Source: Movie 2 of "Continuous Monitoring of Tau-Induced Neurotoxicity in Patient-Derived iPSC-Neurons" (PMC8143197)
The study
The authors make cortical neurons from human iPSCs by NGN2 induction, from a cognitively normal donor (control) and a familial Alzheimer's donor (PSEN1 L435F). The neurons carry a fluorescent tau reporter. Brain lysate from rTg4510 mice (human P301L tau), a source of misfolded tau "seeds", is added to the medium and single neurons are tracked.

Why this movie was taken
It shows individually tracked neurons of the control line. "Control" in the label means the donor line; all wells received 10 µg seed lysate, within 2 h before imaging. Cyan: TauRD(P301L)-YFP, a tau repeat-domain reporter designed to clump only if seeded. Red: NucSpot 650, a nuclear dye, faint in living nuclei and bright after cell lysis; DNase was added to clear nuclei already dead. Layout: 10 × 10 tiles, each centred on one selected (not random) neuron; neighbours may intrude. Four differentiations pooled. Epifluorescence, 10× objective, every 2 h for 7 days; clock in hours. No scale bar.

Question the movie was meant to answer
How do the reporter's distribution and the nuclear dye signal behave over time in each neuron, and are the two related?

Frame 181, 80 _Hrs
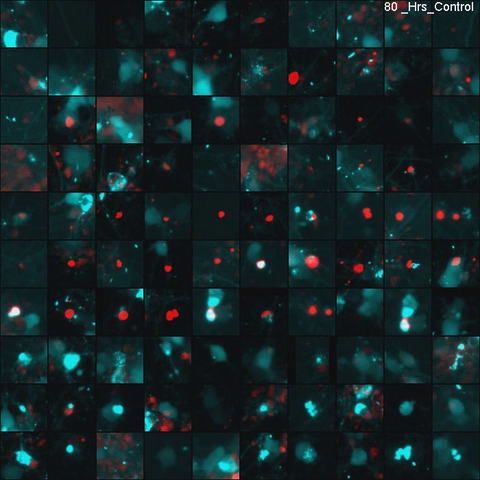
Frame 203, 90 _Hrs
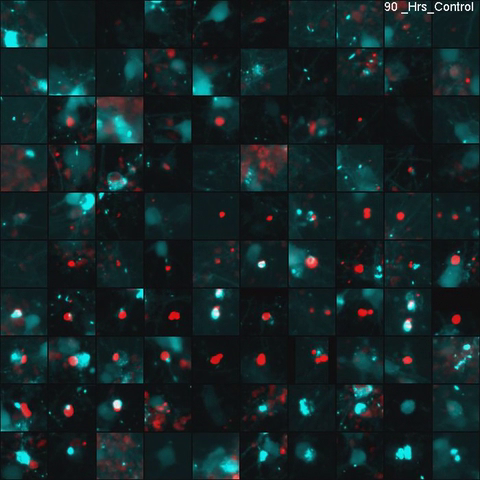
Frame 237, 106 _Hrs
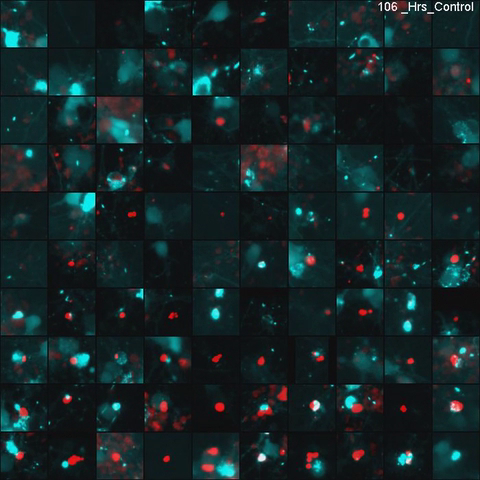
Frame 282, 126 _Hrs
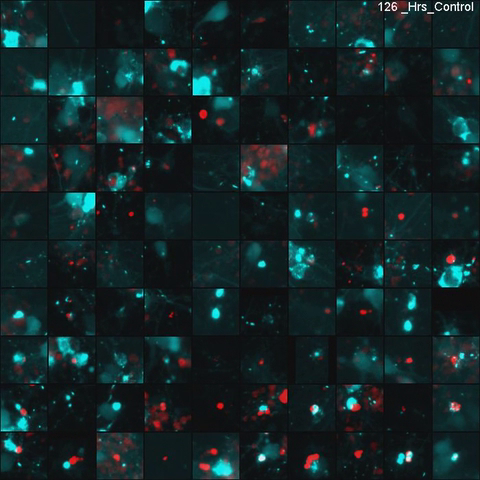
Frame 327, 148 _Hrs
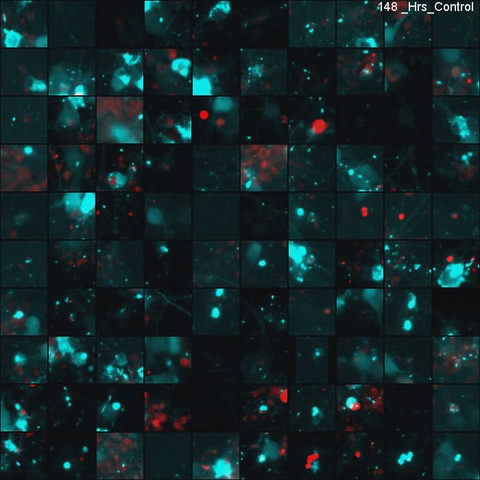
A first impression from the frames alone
Tau signal re-brightens into a starburst at a corpse about 65 h after lysis. This neuron formed puncta by 14 h and lysed by 18 h. Its puncta stay small and modest through 74-80 h, then from about 84 h a brighter, star-shaped cluster occupies the same site as the nuclear stain fades, and persists to the end. A static corpse should not gain reporter. Inference: a second neuron or neurite there may have converted, taken up the debris, or supplied reporter that grew on the exposed aggregate.

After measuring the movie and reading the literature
Fresh tau signal appears beside a dead neuron
In one tile, about 58 hours after a clump-bearing neuron showed its death flash, new tau-reporter signal built up against one side of the leftover clump while the old clump stayed the same, most likely because other nerve fibres crossing the spot formed or carried clumps there, as they do all over these cultures.

First, what is missing: with one reporter colour, nobody can tell from this movie whose tau joins the site, and the idea that the corpse attracts new aggregate came out against it when tested over all scored corpses.

What is seen, in one tile: a neuron forms tau-reporter puncta from 8 h, and a nuclear flash marks lysis at 18 h. From about 76 h cyan at the site climbs, levels off near 90-96 h and stays high. The rise is +44% over the 56-68 h trough but only +22% over the early corpse, which had dimmed first. So the reader's observation holds, though it is modest and gradual.

The new signal lies beside the old clump, not on it. After alignment the half of the site with most of the old puncta is unchanged (74.6 to 75.3) while the other half more than doubles (48.9 to 109.6); a second, drift-corrected method agrees. The difference image shows a compact spot abutting the clump. Mobile puncta come in from the left after 86 h. They come too late to start the rise, so part of the aggregate probably formed in place. Diffuse reporter persists at the lower left throughout, and no soma enters. Neurites of other cells are the simplest source, but that they are alive and belong to other cells is inferred. I had taken the site's new motion as a sign of life; over all control corpses its late motion is ordinary, so I no longer lean on it. The inclusion-bearing cell may also not be the one that flashed: its core signal did not fall at the flash.

How common is it? New signal abuts 8 of 37 scored corpses in this movie and 6 of 29 in the PSEN1 movie; in 8 of these 14 the old clump did not brighten. Corpse-site cyan usually falls (median 0.82 and 0.845). A first near-versus-far test suggested more new aggregate close to clumps, but after correcting for drift there was none: no distance band differed (p at least 0.42). Movie 1's one corpse shows no comparable gain.

The source paper already reports that aggregates travel in neurites and that neurite aggregates rise all week, and it stops scoring at death. The event is thus unplotted but expected: background aggregation landing next to a corpse. Growth on, or seeding by, the debris in this single tile cannot be excluded, and a two-colour mixed culture would settle it.

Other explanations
(1) Corpse aggregate grows by recruiting reporter: about 10%. For: place and delay; conversion at its edge would also be one-sided. Against: old half unchanged; corpse-site cyan falls to median 0.82 of 57 and 0.845 of 46.
(2) A neighbour takes up the debris and is seeded by it: about 8%. Against: no enrichment of new signal near clumps after drift correction; all wells hold seed and neurite aggregates appear everywhere (Fig. 3A). For: a first, uncorrected test did show enrichment (19 v 9 and 18 v 9 corpses), lost on correction.
(3) Focus, re-centring, exposure or fading dye: about 5%. Against: one-sided gain, flat global signal, small offsets.
(4) The inclusion-bearing cell did not die and the flash was another nucleus: about 7%, raised because core signal did not fall at the flash and the diffuse soma signal had already dropped by 12-16 h. Against: the flash sits on the right side of the soma and the soma outline is gone afterwards. If true, this is growth in a living cell, not at a corpse.
(5) A second whole neuron moves in: not supported.

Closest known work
Nearest: PMC8143197 (the source, passages and all figures opened): TauRD-YFP aggregates form and travel in neurites all week in these cultures. Left as new: only that such signal can build up beside a lysed neuron's static clump, which the paper does not follow.
PMC7721367 (passages opened): RD-YFP aggregates in neuronal cells spread mainly by contact/nanotubes, supernatant transfer (including by cell death) barely detected; no corpse followed over time.
PMC10263274 (passages opened): ghost tangles, tau outlasting its neuron in human cortex; static tissue.
PMC8528424 (abstract only): microglia eat tau-bearing neurons and release seeds; no glia here.
PMC7614924 (abstract only): small tau aggregates self-replicate in neurons, about 1 day doubling; living cells.

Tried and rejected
Centred-mask survey as a test of corpse growth: neighbours inside the mask make most of the positives I viewed. Near-versus-far ring test without drift correction: suggested enrichment beside clumps, which vanished on correction. Aggregate-free corpses: centres gain less than far areas (3 v 16 of 40; 1 v 7 of 17), no sign of attraction. Motion as proof of living material: withdrawn, late motion is ordinary for corpses. Unmasking by fading dye: not general. Whole-soma arrival: not seen. Movie 3 tile 10.5: doubtful lysis. An accidental empty query returned nothing relevant.

